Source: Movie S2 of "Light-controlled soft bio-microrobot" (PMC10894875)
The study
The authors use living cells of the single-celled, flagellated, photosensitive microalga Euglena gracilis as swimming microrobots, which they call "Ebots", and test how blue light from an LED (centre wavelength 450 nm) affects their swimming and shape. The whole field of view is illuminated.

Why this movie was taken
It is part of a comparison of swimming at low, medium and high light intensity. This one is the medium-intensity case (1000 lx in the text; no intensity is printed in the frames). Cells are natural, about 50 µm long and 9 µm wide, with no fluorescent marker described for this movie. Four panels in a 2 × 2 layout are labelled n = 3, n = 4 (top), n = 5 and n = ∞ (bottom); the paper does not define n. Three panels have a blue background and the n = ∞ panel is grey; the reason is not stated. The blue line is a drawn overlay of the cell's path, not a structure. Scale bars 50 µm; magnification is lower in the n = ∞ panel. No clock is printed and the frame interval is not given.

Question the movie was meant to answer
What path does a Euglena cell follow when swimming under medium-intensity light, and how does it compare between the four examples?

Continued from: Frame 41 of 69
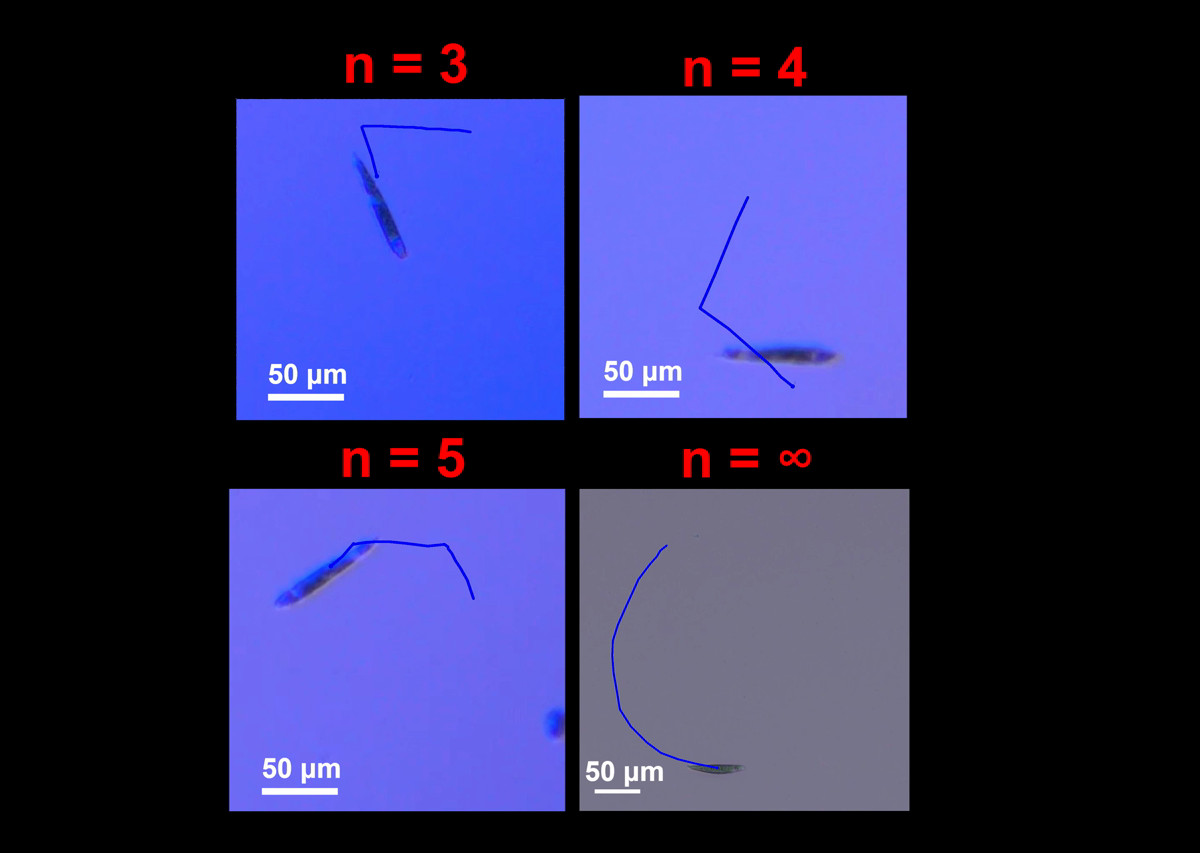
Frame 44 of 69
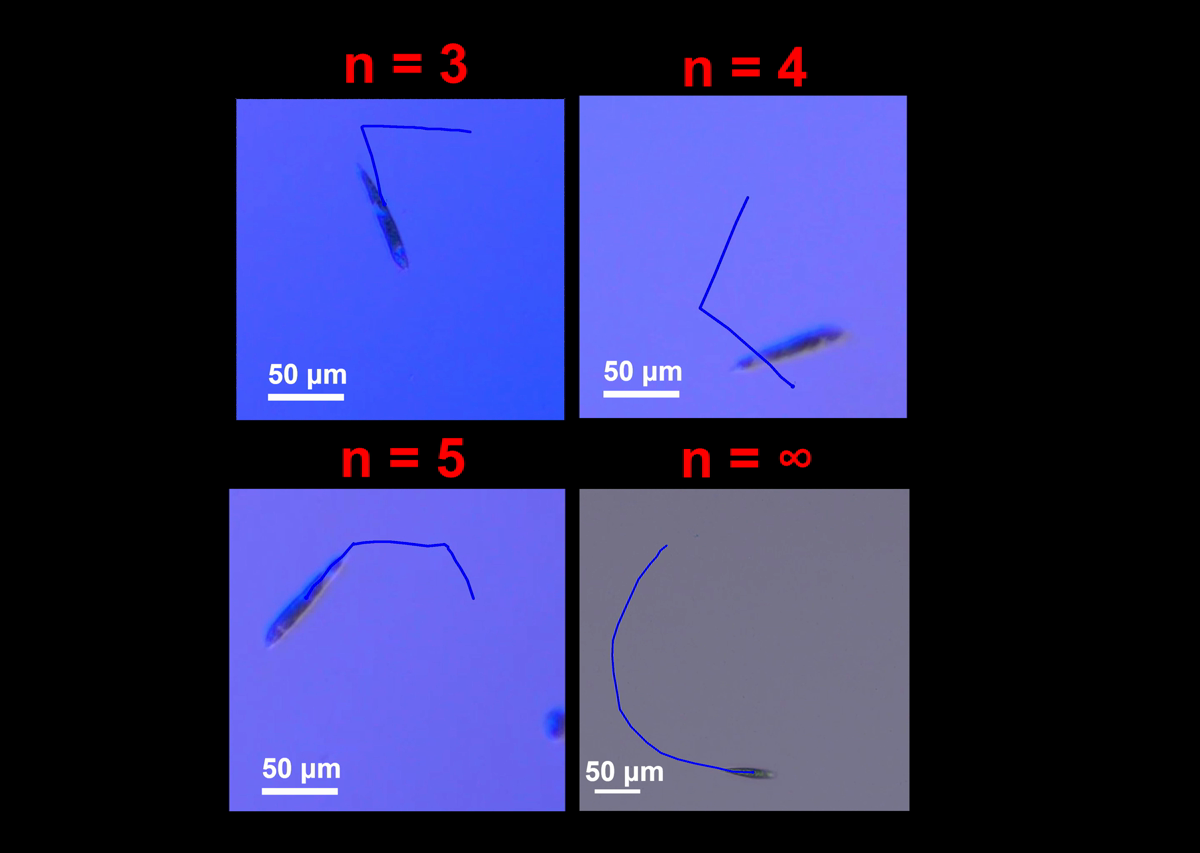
The n = 4 cell is still pivoting through its second corner, while the n = 3 cell has finished its first. The n = 4 cell swings about 14° and then 6° counterclockwise, its centre moving some 8 µm, so its flagellar beat is probably still biased sideways. The corner totals roughly 60°, short of a square's 90°. The n = 3 cell advances about 8 µm with no measurable rotation, holding roughly 112° from its first side; the marker slides along its body and overstates that travel.

The n = 5 cell swims about 20 µm while turning another 15–18°, mostly early, then nearly straightens. Its second corner now totals about 48°, and shows that steering can fade gradually without stopping propulsion.

The n = ∞ cell travels about 40 µm, tips back about 15° and recovers most of it. Its net heading barely changes, so rolling wobble temporarily offsets or masks its arc. All cells stay extended.

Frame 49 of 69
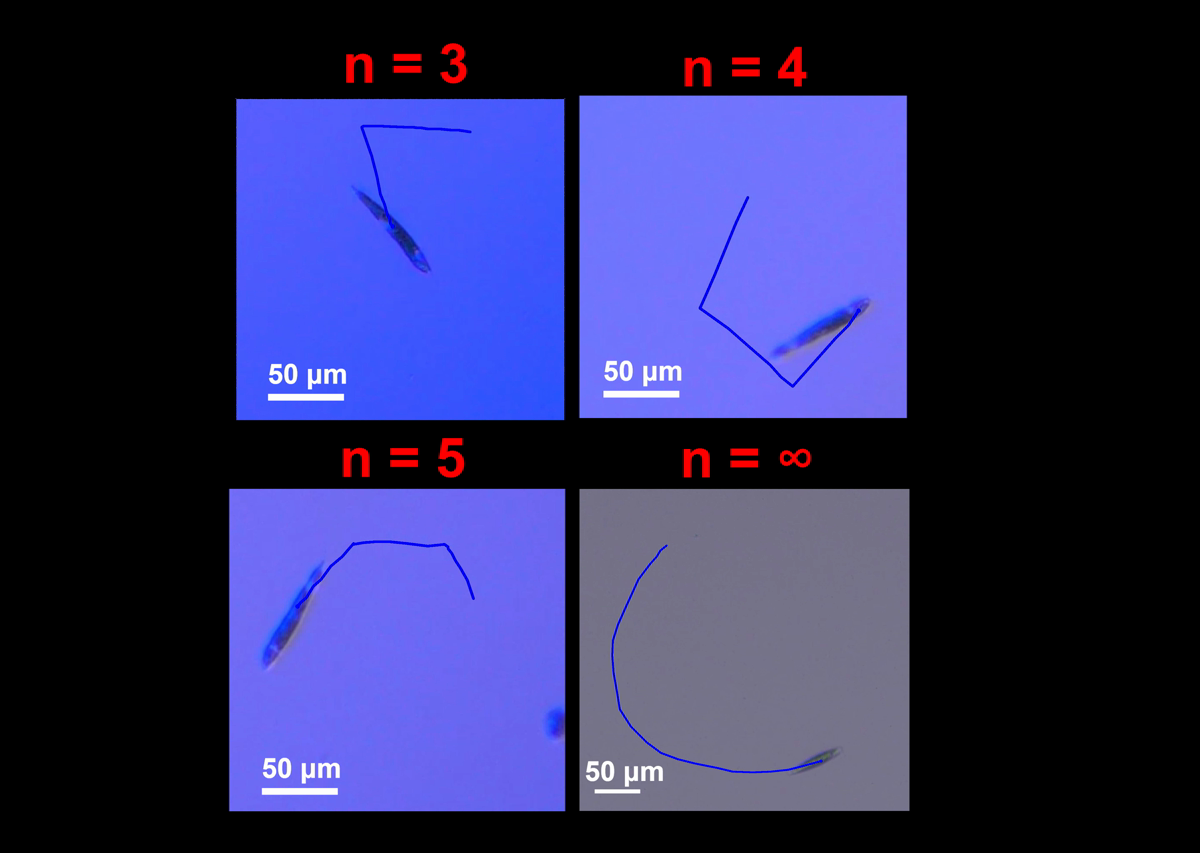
The n = 3 cell is now entering a new pivot, while the n = 4 cell returns to swimming. After creeping forward along a steady heading, n = 3 swings about 18° counterclockwise for roughly 10 µm of travel, its tail moving opposite to the front. It now points about 130° from its first side. This probably starts its second corner, with the flagellar beat biased sideways again.

The n = 4 cell advances about 25 µm while still rotating 12°. Its body has turned roughly 70° through this corner, but the near-90° drawn angle exaggerates that: the marker had left the cell, then jumped back to its front half. The n = 5 cell advances some 12 µm and turns another 12°, mostly late, perhaps beginning a third corner.

The n = ∞ cell travels about 70 µm, tipping forward, back, then forward again for a net 30° or so. Rolling wobble thus rides on sustained curved swimming, now nearly a half-circle. All cells stay extended.

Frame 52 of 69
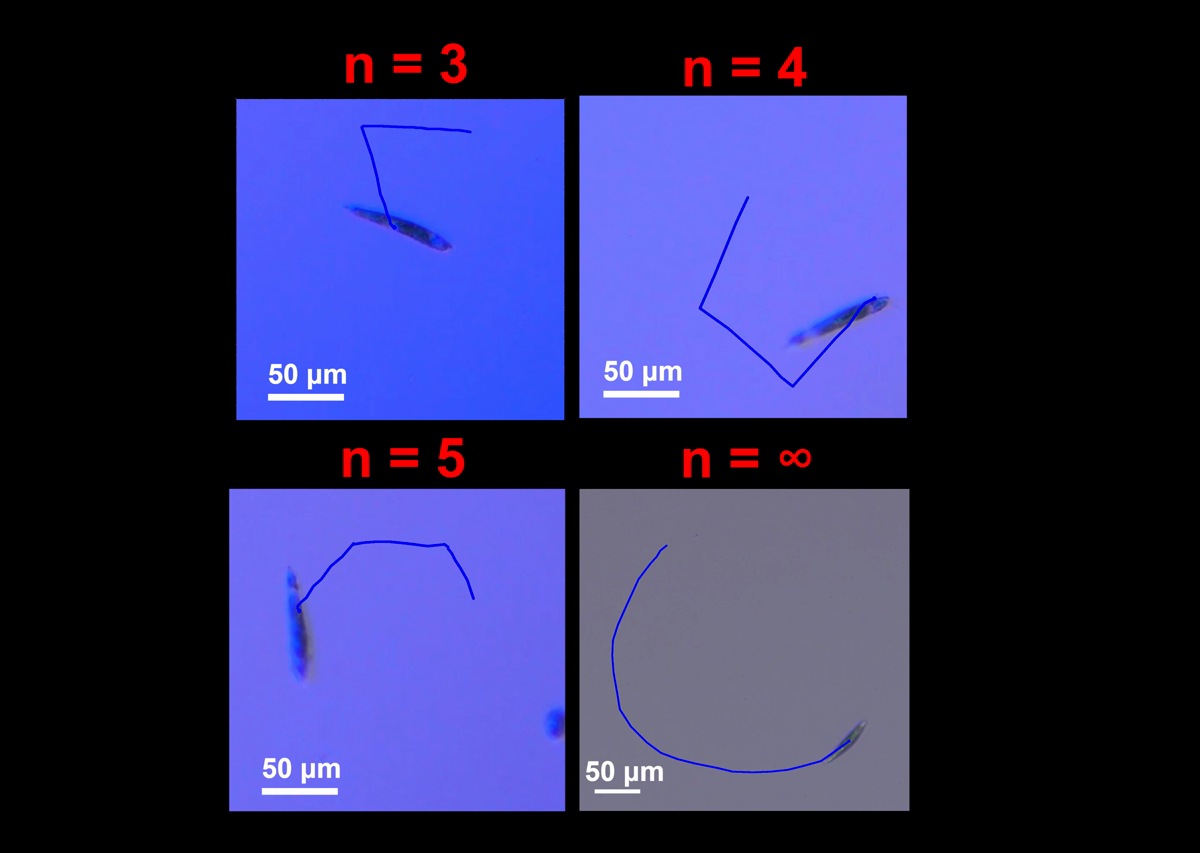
The n = 3 and n = 5 cells are now pivoting at the same time, while the n = 4 and n = ∞ cells keep swimming. The n = 5 cell swings about 37° counterclockwise in steps of 10–15° as its centre moves under 10 µm. This confirms the third corner and makes it sharper than the second. The n = 3 cell rotates about 27° for roughly 5 µm, its front and tail sweeping opposite ways, so its second corner has begun. At this size viscosity prevents coasting, so each swing needs continuing flagellar force, probably directed sideways by the blue-light response.

The n = 4 cell advances about 12 µm and tips back roughly 5°. Its corner has therefore ended for now, and the small reversal may be rolling wobble. The n = ∞ cell covers nearly 40 µm, tipping back about 15° and then forward about 35°, so its wobble still rides on the arc. All cells stay extended.

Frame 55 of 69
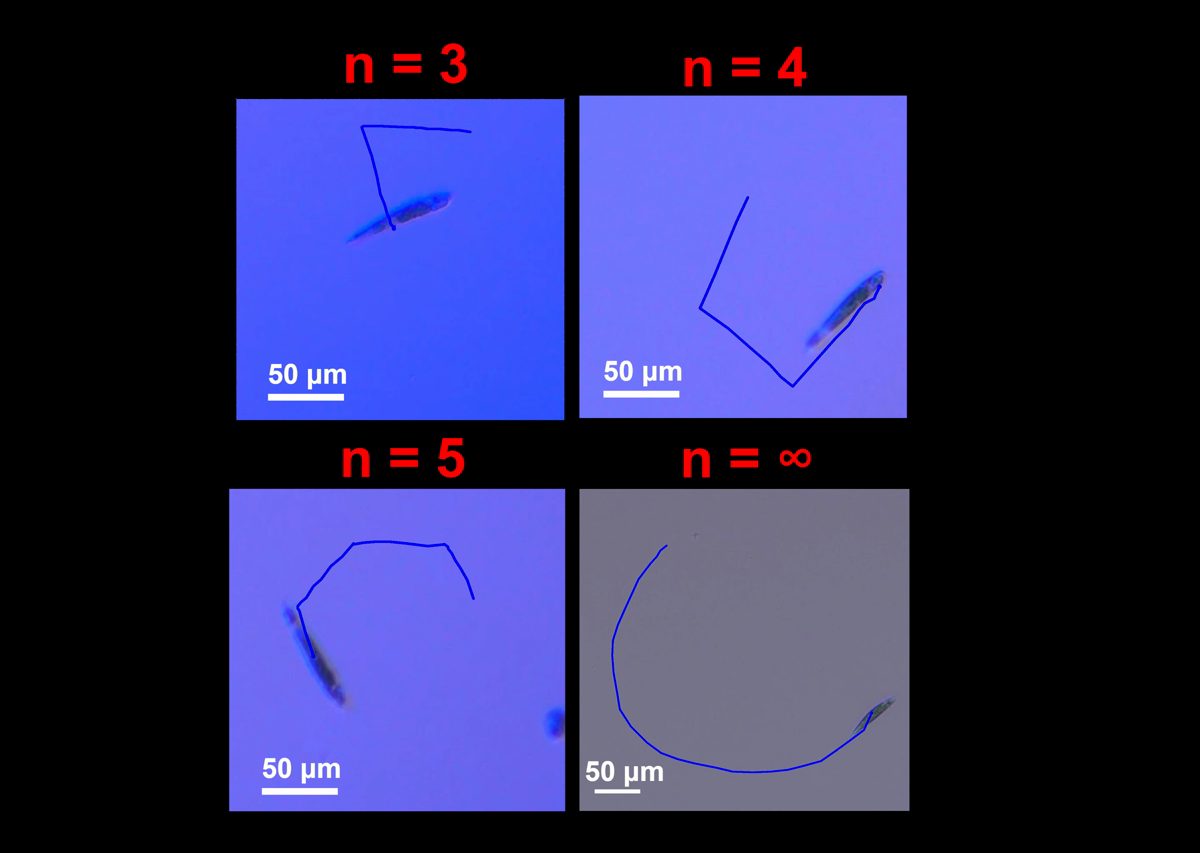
The n = 3 cell is now turning almost on the spot, while the n = 5 cell leaves its corner and returns to swimming. The n = 3 body swings about 45° counterclockwise for under 10 µm of travel, about 9° and then 36° between distinct frames; since the frames are unevenly spaced, this need not mean that the turn sped up. Its second corner is now near 90°, short of a triangle's 120°. The flagellar thrust probably stays mostly sideways.

The n = 5 cell turns about 20° as it resumes advancing, then steers only slightly, covering roughly 25 µm. Its third corner totals about 70–75°, close to a regular pentagon's 72°, which suggests that the sideways bias fades as forward thrust recovers.

The n = 4 cell turns again, about 20° for some 9 µm. This may be a new corner, or the late completion of the last one, now near 85°. The n = ∞ cell swims about 40 µm, tipping back roughly 10° without yet recovering, so its arc briefly flattens. All cells stay extended.

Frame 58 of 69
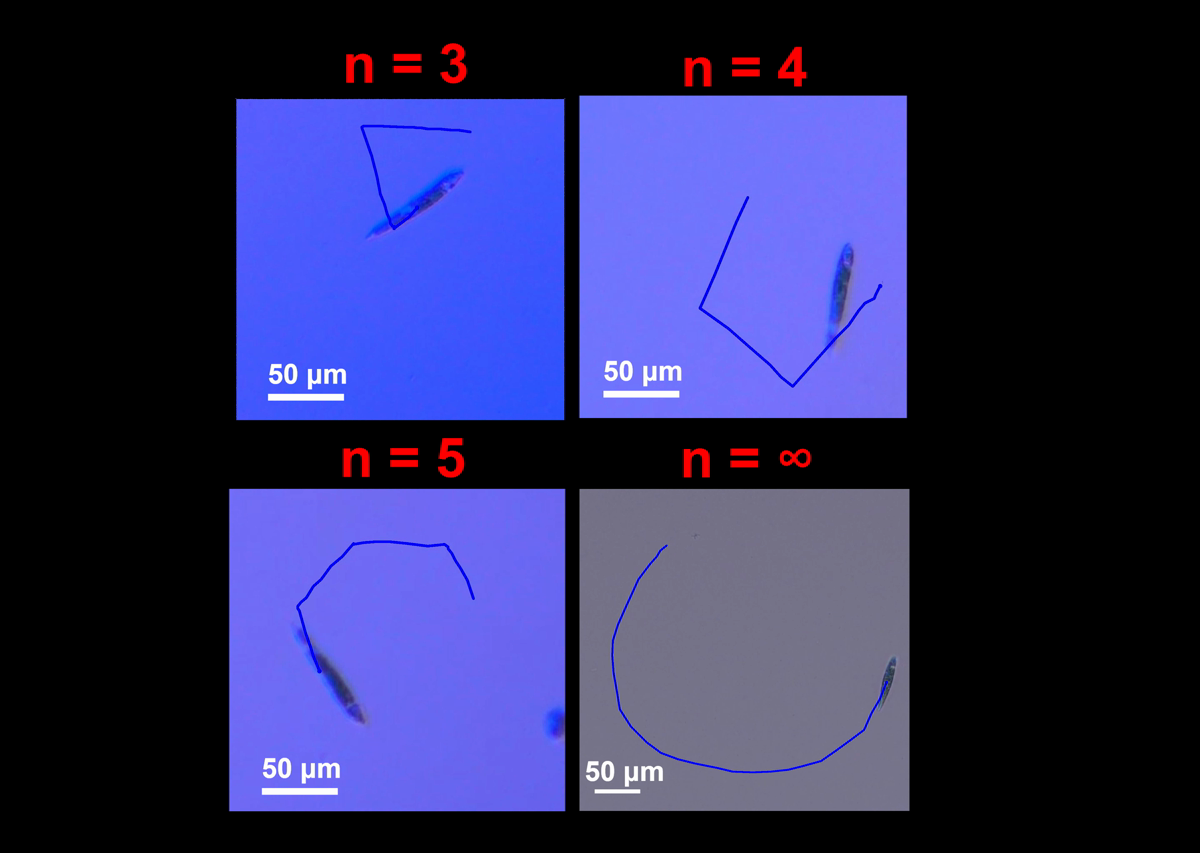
The n = 4 cell is pivoting while the n = 3 cell resumes swimming. The n = 4 cell swings about 35° counterclockwise in two similar steps, its centre moving only some 9 µm. Together with its earlier 20° turn, this favours a third corner over late completion of the second. Its flagellar thrust is therefore probably biased sideways again; the path marker stays behind and misses this turn.

The n = 3 cell adds about 10° to its second corner, now near 100°, in shrinking steps as it advances roughly 13 µm. The n = 5 cell swims about 16 µm and turns only some 4°, so mainly forward thrust now dominates its fourth side.

The n = ∞ cell swings about 35° in one early step, reversing its recent tip-back, then holds that axis while swimming on. It covers some 40 µm, so wobble again rides on its arc without stopping propulsion. All cells stay extended.

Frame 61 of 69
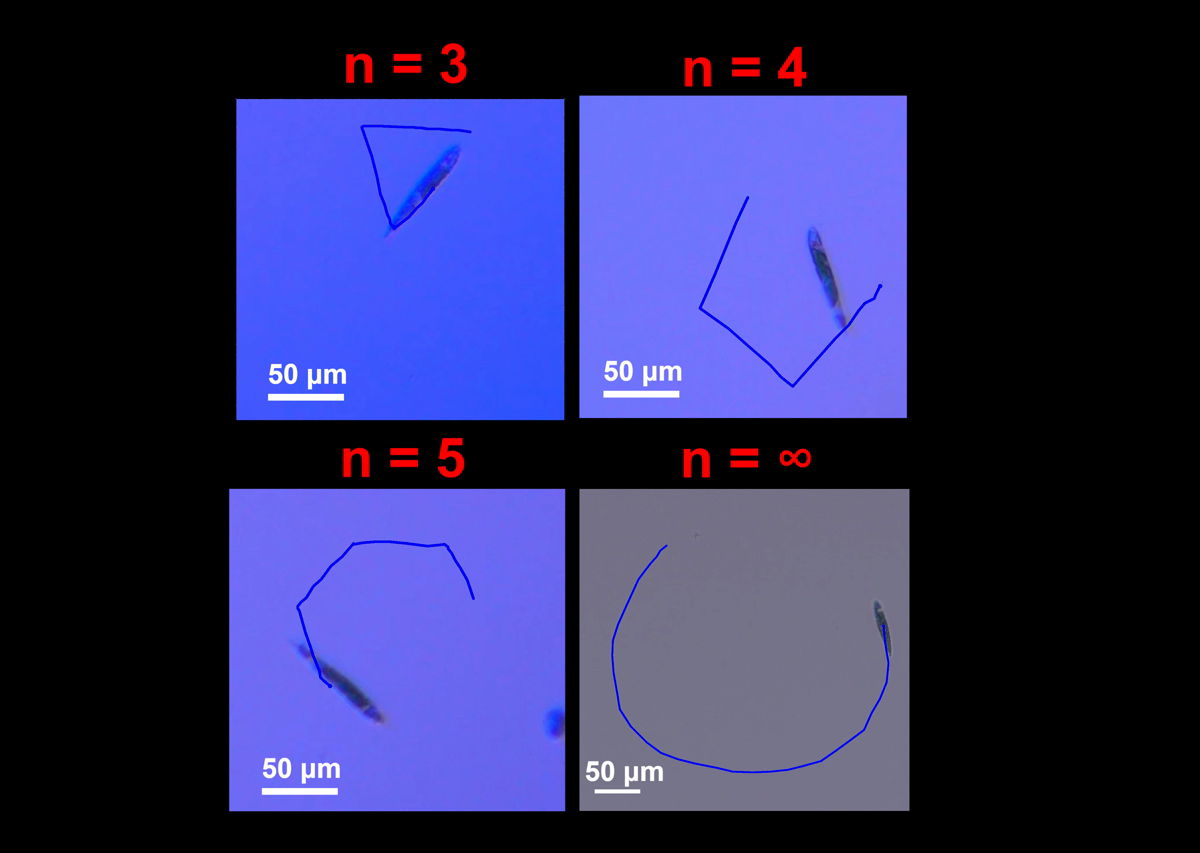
The n = 4 cell is finishing a pivot and beginning to swim, while the n = 3 and n = 5 cells are turning again. The n = 4 cell rotates about 27° counterclockwise in two even swings of 13–14°, but now advances some 14 µm. Its third corner is therefore near 80°, approaching a square's 90°, and forward thrust is probably recovering as the sideways bias fades.

The n = 3 cell creeps forward, then turns about 13°, mostly late, for roughly 10 µm of travel. Its second corner thus reaches about 115°, close to what a triangle needs. The n = 5 cell creeps forward, then swings 10° or so with its tail moving opposite to its front, perhaps starting a fourth corner.

The n = ∞ cell covers about 60 µm: it tips back slightly, turns 30–40° in one step, then holds that axis. This repeats its last pattern, supporting roll-coupled steering during continuous propulsion, well past a half-circle. All cells stay extended.

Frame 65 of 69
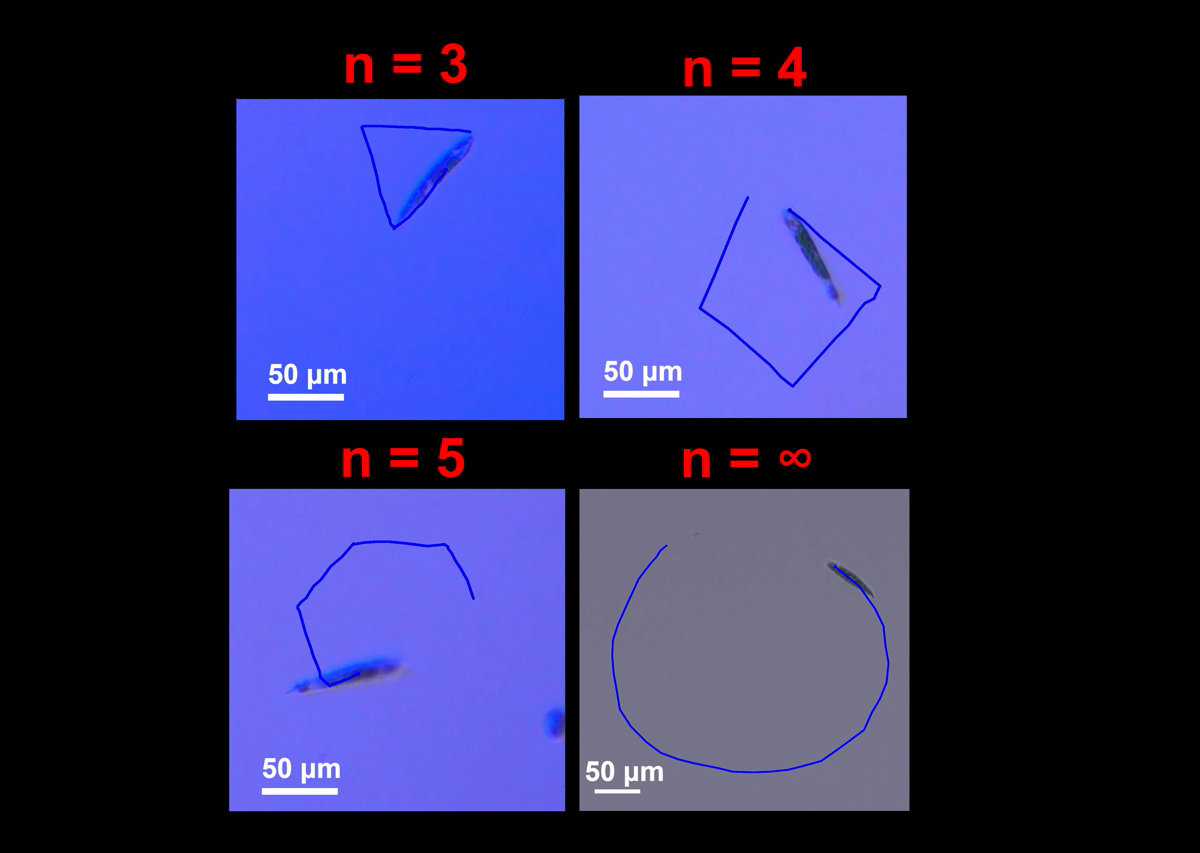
The n = 5 cell is pivoting through its fourth corner, while the n = 3 and n = 4 cells swim on. The n = 5 body swings about 55° counterclockwise in steps that grow from 10° to nearly 20°, front and tail sweeping opposite ways as its centre shifts less than 10 µm. With its earlier 10° or so, this corner is near a pentagon's 72°. The growing steps suggest that the sideways flagellar thrust is still building, perhaps as the blue-light response strengthens.

The n = 3 cell advances about 11 µm with almost no net rotation. Its front reaches the start of the drawn path, closing the triangle, but no third corner has been swum.

The n = 4 cell covers about 18 µm and turns 12°, bringing its third corner near 90°. The straight fourth side is a marker jump to its front, not a route its body followed.

The n = ∞ cell travels about 60 µm and turns some 35–40° net: it tips back by less than 10°, then swings forward in two large steps. Propulsion and steering still overlap about three-quarters of the way round. All cells stay extended.

